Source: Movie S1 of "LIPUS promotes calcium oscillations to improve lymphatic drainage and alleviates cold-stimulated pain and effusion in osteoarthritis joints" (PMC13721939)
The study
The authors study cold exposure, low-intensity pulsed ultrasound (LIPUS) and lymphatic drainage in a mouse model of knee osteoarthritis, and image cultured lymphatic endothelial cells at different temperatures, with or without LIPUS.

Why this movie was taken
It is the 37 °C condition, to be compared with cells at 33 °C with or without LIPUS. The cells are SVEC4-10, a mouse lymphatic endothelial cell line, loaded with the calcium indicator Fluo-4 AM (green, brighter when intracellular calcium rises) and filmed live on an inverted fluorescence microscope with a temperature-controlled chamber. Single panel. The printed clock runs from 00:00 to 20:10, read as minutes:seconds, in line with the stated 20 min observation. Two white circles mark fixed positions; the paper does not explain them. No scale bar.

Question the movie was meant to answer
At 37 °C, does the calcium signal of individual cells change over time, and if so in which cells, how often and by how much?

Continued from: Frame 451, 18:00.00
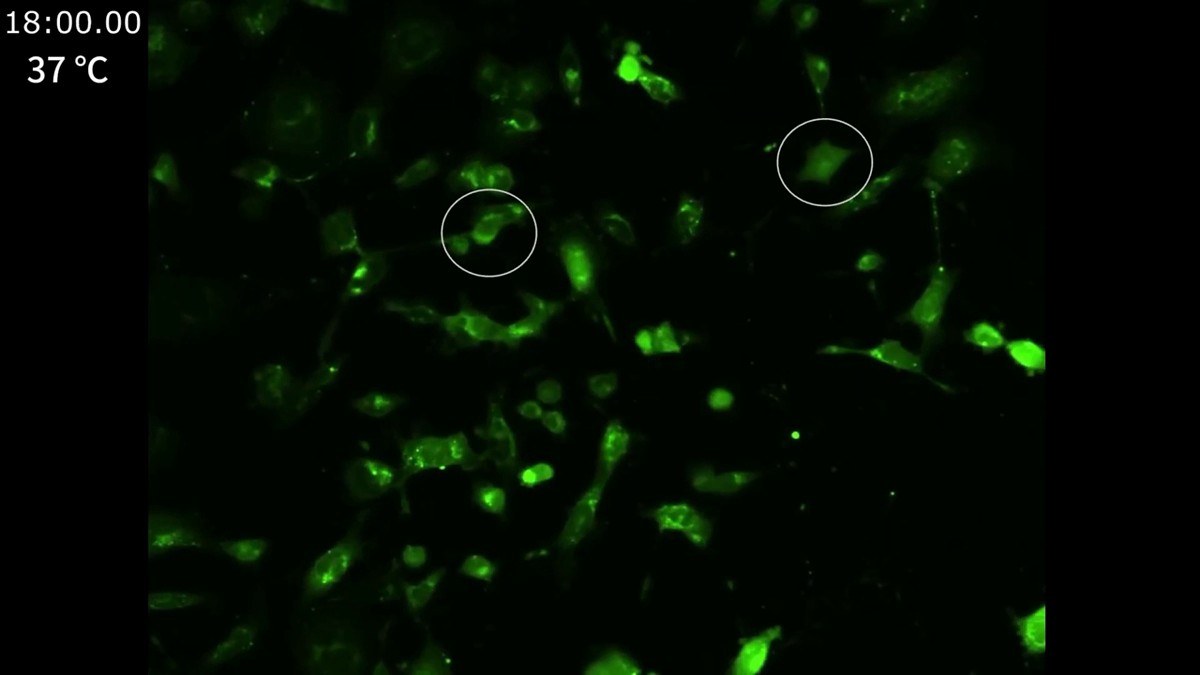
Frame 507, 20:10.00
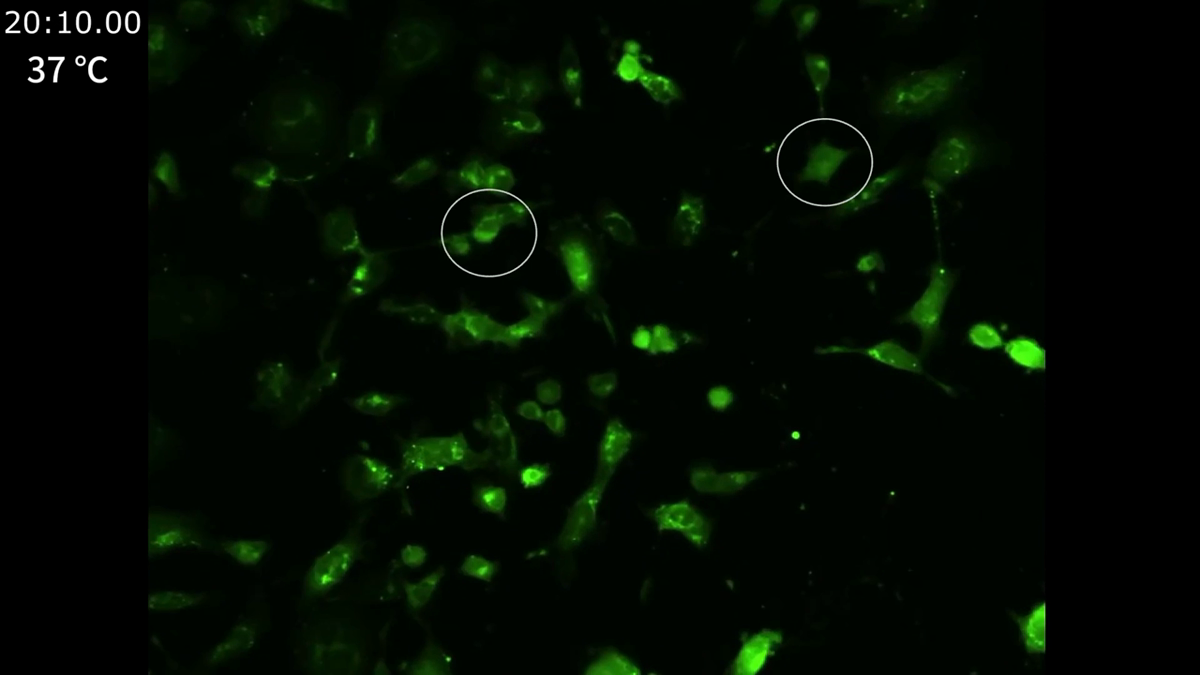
The right-circled cell completes a slow rise: its total Fluo-4 signal peaks at 18:16–18:40, about a third above its low at 14:40, and falls back by 20:10. Its centre follows the same course and other spread cells stay level. Its area grows by about a tenth at the peak, so spreading or brighter edges may contribute, but a slow calcium wave lasting some minutes is probable. It differs clearly from the brief pulses of the left-circled cell, which ends the movie still quiet, with a slight change of outline.

The compact blebbing cell takes back its side lobe: the two smooth lobes hold until about 18:48, draw together from 18:56, and by 20:10 form one small, ragged-edged body. Reabsorption into a single body strengthens the bleb reading over division. A rebuilt actomyosin cortex probably pulled the membrane back. Its total signal rises slightly as the lobes join and then falls by about a sixth as it compacts, so no calcium rise accompanies the compact state. The lobed pair stays in contact and keeps reshaping its lobes.

Over 20 minutes at 37 °C, a few cells signal, each in its own way: three brief pulses in the left-circled cell, a slow late wave in the right-circled one, and longer rises in two blebbing cells, while most cells stay near a slowly fading baseline. Touching neighbours of the left-circled cell never follow it. The 33 °C and LIPUS effects cannot be judged from this movie alone.

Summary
These cultured lymphatic endothelial cells keep resting calcium low by pumping it into the endoplasmic reticulum and out of the cell; in human lymphatic endothelium, store release and store-operated entry together produce brief rises (PMC4385995). At 37 °C most cells held a fairly stable Fluo-4 baseline that faded by about a tenth. The left-circled cell produced three brief transients, at 00:40, 02:56 and 04:08, and then stayed quiet to 20:10. Each filled its usually dim centre, and touching neighbours did not follow. IP3-receptor release with SERCA reuptake is probable but untested. The right-circled cell behaved differently: it dimmed slowly, then rose in two broad waves near 15:52 and 18:16–18:40. Two blebbing cells also changed their total signal more than their area: the lobed upper-cluster cell was raised at 02:40–03:52 and about 09:28–12:40, and the compact cell below at 03:20–04:08 and 13:20–13:52. Meanwhile, rounded cells contracted, blebbed and spread; the compact cell held two smooth lobes from 16:40 to 18:48, then drew them into one body by 20:10, probably through actomyosin tension.

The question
Mostly answered for these cells. The left-circled cell rose three times in 20 minutes, 2.3 and 1.2 minutes apart, its total signal reaching about 1.6, 2.4 and 1.5 times baseline; views at 00:56, 03:20 and 05:04 show the recoveries. The right-circled cell fell by about a quarter until 14:40, partly recovered at 15:52 and peaked at 18:40 about a third above its low. The upper-cluster cell gained about 40% at 09:36 and the compact blebbing cell about 30% at 13:20, both underestimated because they reach the top of the display range. One further cell, linked to the left group by a thin process, rose by about a third at 03:20. Most others showed no clear transient. The cells are refreshed only about every 24 s, so shorter pulses are missed and rise times are unknown; Fluo-4 is not ratiometric, so these are not concentrations. Temperature and LIPUS effects need the companion movies.

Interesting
1. Fluo-4 becomes more punctate in several cells, mostly within the first few minutes, while the overall signal fades. Dye moving into organelles is probable, and could partly hide later cytosolic transients. Confidence is moderate. Test with organelle markers, an anion-transport inhibitor, a final ionomycin challenge, or a genetically encoded cytosolic sensor.

2. Thin processes link separated cells from the start: one reaches the left-circled group and becomes straighter and clearer by 02:40, and a beaded strand on the right joins two cells throughout. The cell beyond the first process brightened at 03:20, just after the circled cell's largest transient, but only once. The strands could be retraction fibres, adhesive tethers or open nanotubes. The strands are clear; their identity and any signal transfer are uncertain. Test with membrane and actin labels, dye transfer, and calcium uncaging in one cell.

3. In the upper-cluster cell, blebs doubled in Fluo-4 brightness at 09:36 without growing, and dimmed again by about 13:00. In carcinoma cells, STIM–Orai1 entry raises calcium in expanding blebs (PMC7817837), so local entry is possible; a whole-cell rise that looks larger in the blebs, because the body is near the display limit, is equally possible. Confidence is moderate for a rise and low for its source. Test with lower exposure, a volume dye and an Orai blocker.

